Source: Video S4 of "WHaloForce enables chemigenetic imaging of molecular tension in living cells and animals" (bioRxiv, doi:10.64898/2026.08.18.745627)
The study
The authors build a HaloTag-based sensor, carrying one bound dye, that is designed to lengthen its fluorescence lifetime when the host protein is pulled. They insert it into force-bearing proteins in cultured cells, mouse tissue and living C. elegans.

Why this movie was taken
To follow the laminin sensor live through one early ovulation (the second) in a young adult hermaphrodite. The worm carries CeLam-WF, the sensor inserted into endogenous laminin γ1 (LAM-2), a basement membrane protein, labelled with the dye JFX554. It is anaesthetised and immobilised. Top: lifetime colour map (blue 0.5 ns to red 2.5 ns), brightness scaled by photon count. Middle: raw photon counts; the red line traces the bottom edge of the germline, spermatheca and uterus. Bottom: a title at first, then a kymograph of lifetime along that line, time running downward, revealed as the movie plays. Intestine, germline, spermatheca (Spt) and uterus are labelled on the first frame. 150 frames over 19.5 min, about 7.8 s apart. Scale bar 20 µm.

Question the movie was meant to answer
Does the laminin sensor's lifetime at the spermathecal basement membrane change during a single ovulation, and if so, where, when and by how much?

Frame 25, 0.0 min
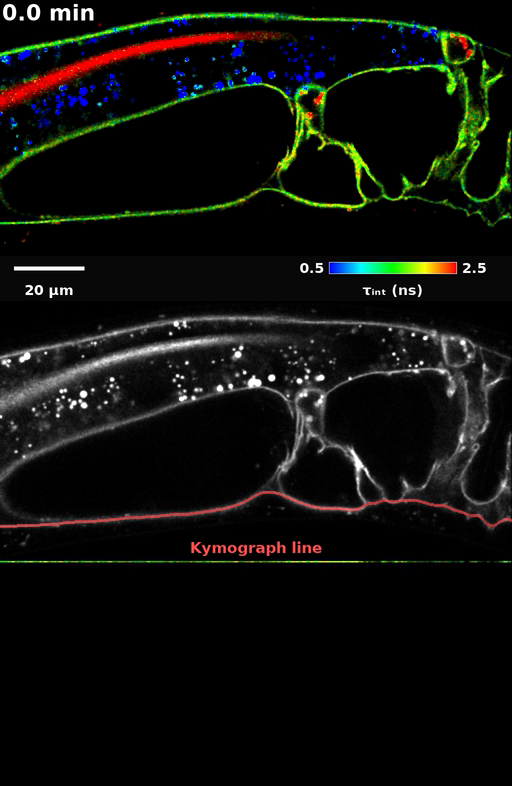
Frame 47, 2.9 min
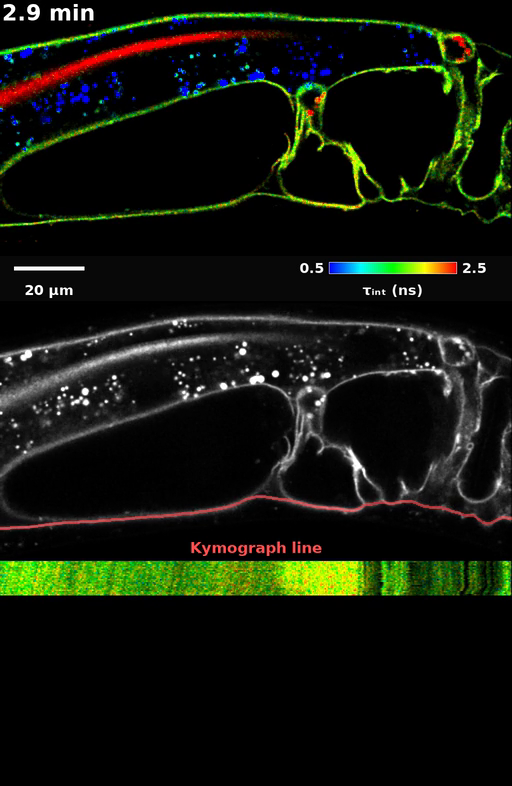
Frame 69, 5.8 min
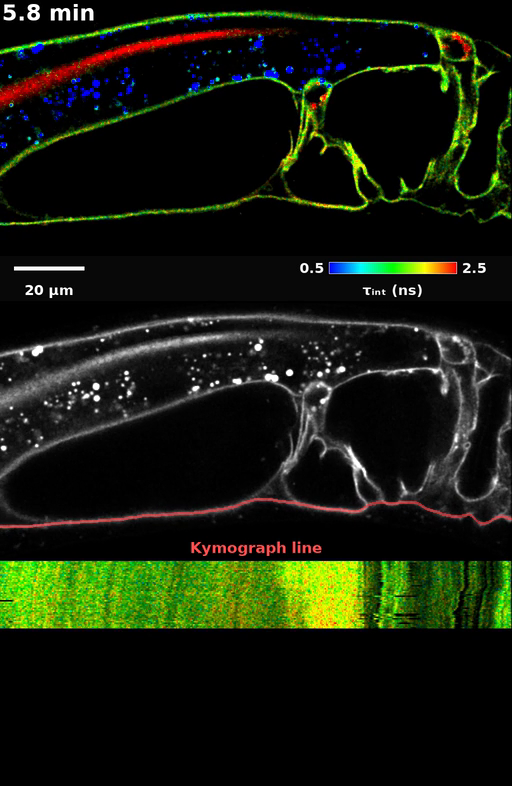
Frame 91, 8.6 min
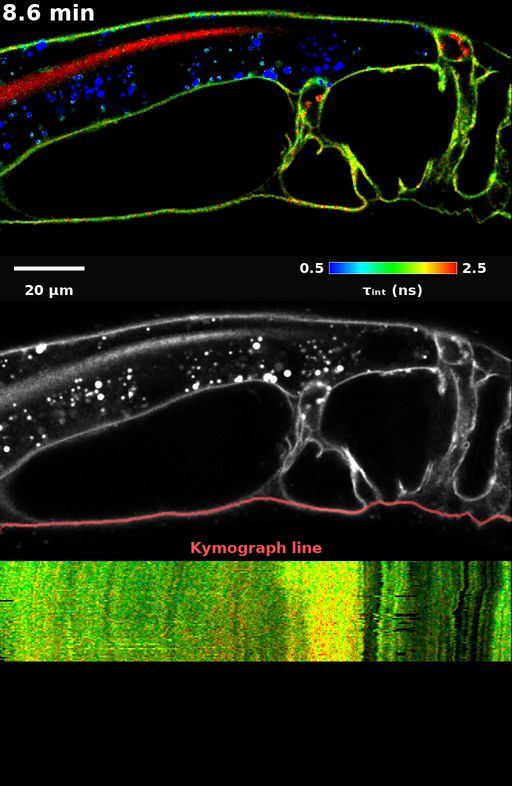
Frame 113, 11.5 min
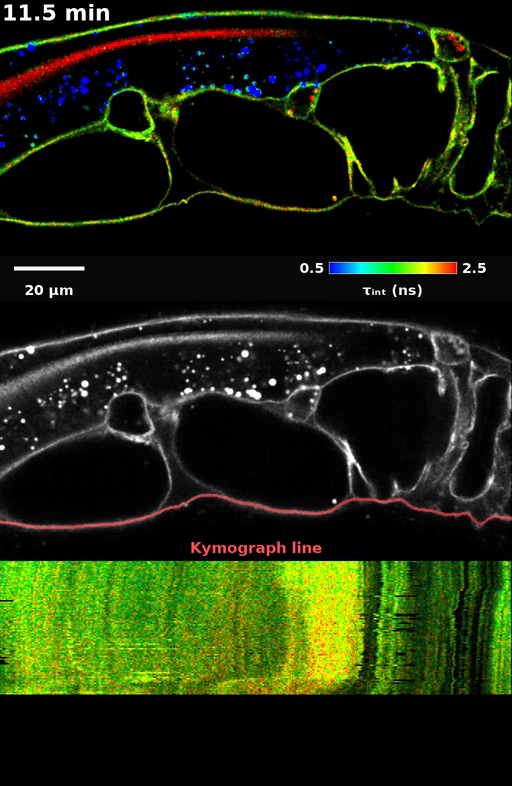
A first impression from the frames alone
The long laminin lifetime is carried by the spermathecal sheet as the organ moves. Seen: before any oocyte enters, spermathecal laminin reads about 0.17-0.20 ns above germline laminin, with a sharp step at the junction. After expulsion the chamber re-forms roughly 15 µm closer to the gonad, and the long-lifetime zone moves with it. The ventral edge that is now under the uterus no longer shows the zone. This rules out a fixed optical or field effect. Inference: the offset is a property of this matrix or of its constant load. A tissue-specific composition or dye environment fits better than tension from contents, because the offset barely changes while length doubles.

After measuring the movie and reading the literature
Long-lifetime laminin zone travels with the spermatheca
In the one ovulation filmed (one worm), the patch of laminin with a longer sensor lifetime stays with the spermathecal wall as the organ stretches and re-forms about 20 µm nearer the gonad; other animals in the same paper argue against matrix composition or dye environment as its main cause.

What cannot be tested here comes first: there is one ovulation in one worm, no control movie, no acute unloading and no raw decays. Movement of the zone is seen; its cause is not tested in this worm.

The spermatheca is a contractile sac pulled over each oocyte, stretched, and emptied into the uterus. Laminin in its wall reads a longer sensor lifetime than laminin around gonad and uterus. Does that zone belong to the tissue or to a place in the image, and does composition explain it?

The zone is real. Before entry the core wall is 0.19 ns above germline, in both the kymograph and an independent re-trace. In the well-filled brightness bins the gap remains 0.17-0.20 ns.

In this 1 of 1 ovulation the zone moves with the organ. With body drift undone, columns that held spermatheca and then uterus lose 0.15 ns of contrast, and columns near the old fold gain 0.13. The fold itself slides 19 µm at entry; the proximal lifetime edge ends about 21 µm nearer the gonad, about 17-20 µm net of drift. Two points go against the first reader. There is no single sharp step: a collar of gonad edge is already 0.15 ns high, with a dip before the chamber. And the collar's columns hardly change, so that part of the new zone is no evidence of movement.

The reader preferred composition over tension because contrast barely changes as length nearly doubles. The flatness is right on average: 0.188 before, 0.195 stretched, 0.165 after, though a local rise near 0.03 is possible. The inference is weak. The paper's same-site, same-dye control lacks the contrast, as does the off-axis sensor at day 1. It is absent at L4, and grows with ovulation count over 53 spermathecae; non-ovulating animals have low spermathecal lifetime. A sensor that switches near 5 pN and may re-quench slowly need not follow each stretch. Still, Fig. 6f's line starts near 0.08 ns at zero ovulations, so part of this worm's 0.18 may predate ovulation. Retained load, loading history and label age stay unresolved, as the authors say.

One point goes beyond the paper's wording. Germline and uterus rise 0.20 ns over this movie, the spermatheca 0.18, so local contrast does not increase. The 'modest increase' may be largely field-wide here. Dorsal body wall rises only 0.10, and the neighbours also deform, so this is unsettled.

Overall: a sound observation in one event, already visible in the paper's kymograph and Fig. 6e, whose preferred cause the published controls disfavour.

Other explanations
(a) Composition or dye environment (the reader's choice). For: mean contrast is flat while length nearly doubles; Fig. 6f intercept above zero. Against: same-site, same-dye cpHalo and the off-axis sensor show near-zero contrast at L4 and day 1, and the contrast depends on ovulation. A flat offset does not separate composition from load: the sensor switches near 5 pN, reports occupancy, and re-quenching is incompletely defined. A composition change that alters quenching or force transmission only at this insertion, and only after ovulation, is not excluded. About 0.2 as main cause in this worm. (b) Fixed optical or field effect. For: x=224-256 is elevated before and after. Against: two other column sets swap, drift-corrected. 0.03 as main cause. (c) Brightness bias. Against: at matched brightness (500-700) 1.96 against 1.79 before and 2.03 against 1.83 stretched. The lowest bin before entry gives only 0.08 but has 19 samples, and the highest 0.10 with 83. 0.03. (d) Label age, accessibility or selective retention of old laminin: left open by the authors (Fig. 6i,j); could contribute, about 0.3. (e) Acute tension from contents: mean change +0.008 ns [-0.002-0.016]; a local rise of about 0.03 is possible, so small, not excluded.

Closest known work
Nearest, opened: source preprint 10.64898/2026.08.18.745627. Same offset, same movie, decisive controls in other worms. Left as new: the explicit movement argument, the gonadal collar, and the equal rise in germline and uterus; all from 1 worm. PMC3650001 (passages opened): spermathecal cells are stretched by the oocyte and constrict through FLN-1/PLC-1 and calcium; same mechanical cycle, but my search of it returned nothing on laminin or basement membrane lifetime in the passages shown. Listing only, not opened: PMC12381658 (LAM-2 localisation at nerve cords; no tension), PMC13741015 (agrin enriched in pharyngeal basement membrane; precedent for tissue-specific composition, other organ), PMC13278125 (chemigenetic membrane-tension reporter; other target). The paper's reference 43 on spermathecal expansion and fibulin-collagen was not found.

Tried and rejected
Brightness bias: rejected at matched brightness in the well-filled bins. Body drift: too small, and the column swap survives its correction. Repeated frames: none. Kymograph-only artefact: re-trace agrees. Red clipping: at most 2% of signal. Sensitivity: an artificial +0.05 ns added to the post segment moves the contrast change from about -0.024 to +0.024 as it should; this checks arithmetic only, not the colour inversion. Ventral line only: chamber walls elsewhere read 1.90 against 1.80 at dorsal germline before, 1.91-2.02 against 1.69 after, but dorsal uterus reads 1.51/1.70 and boxes are hand-placed near intestine, so weak. Distal edge fits after expulsion are poor, not used. Summed chamber brightness is not constant (67.6k early, 55.0k late pre-entry, 64-71k stretched, 78-84k after) and the display saturates, so it does not prove material conservation. Germline brightness falls up to 13%; cause of field-wide rise not resolved.

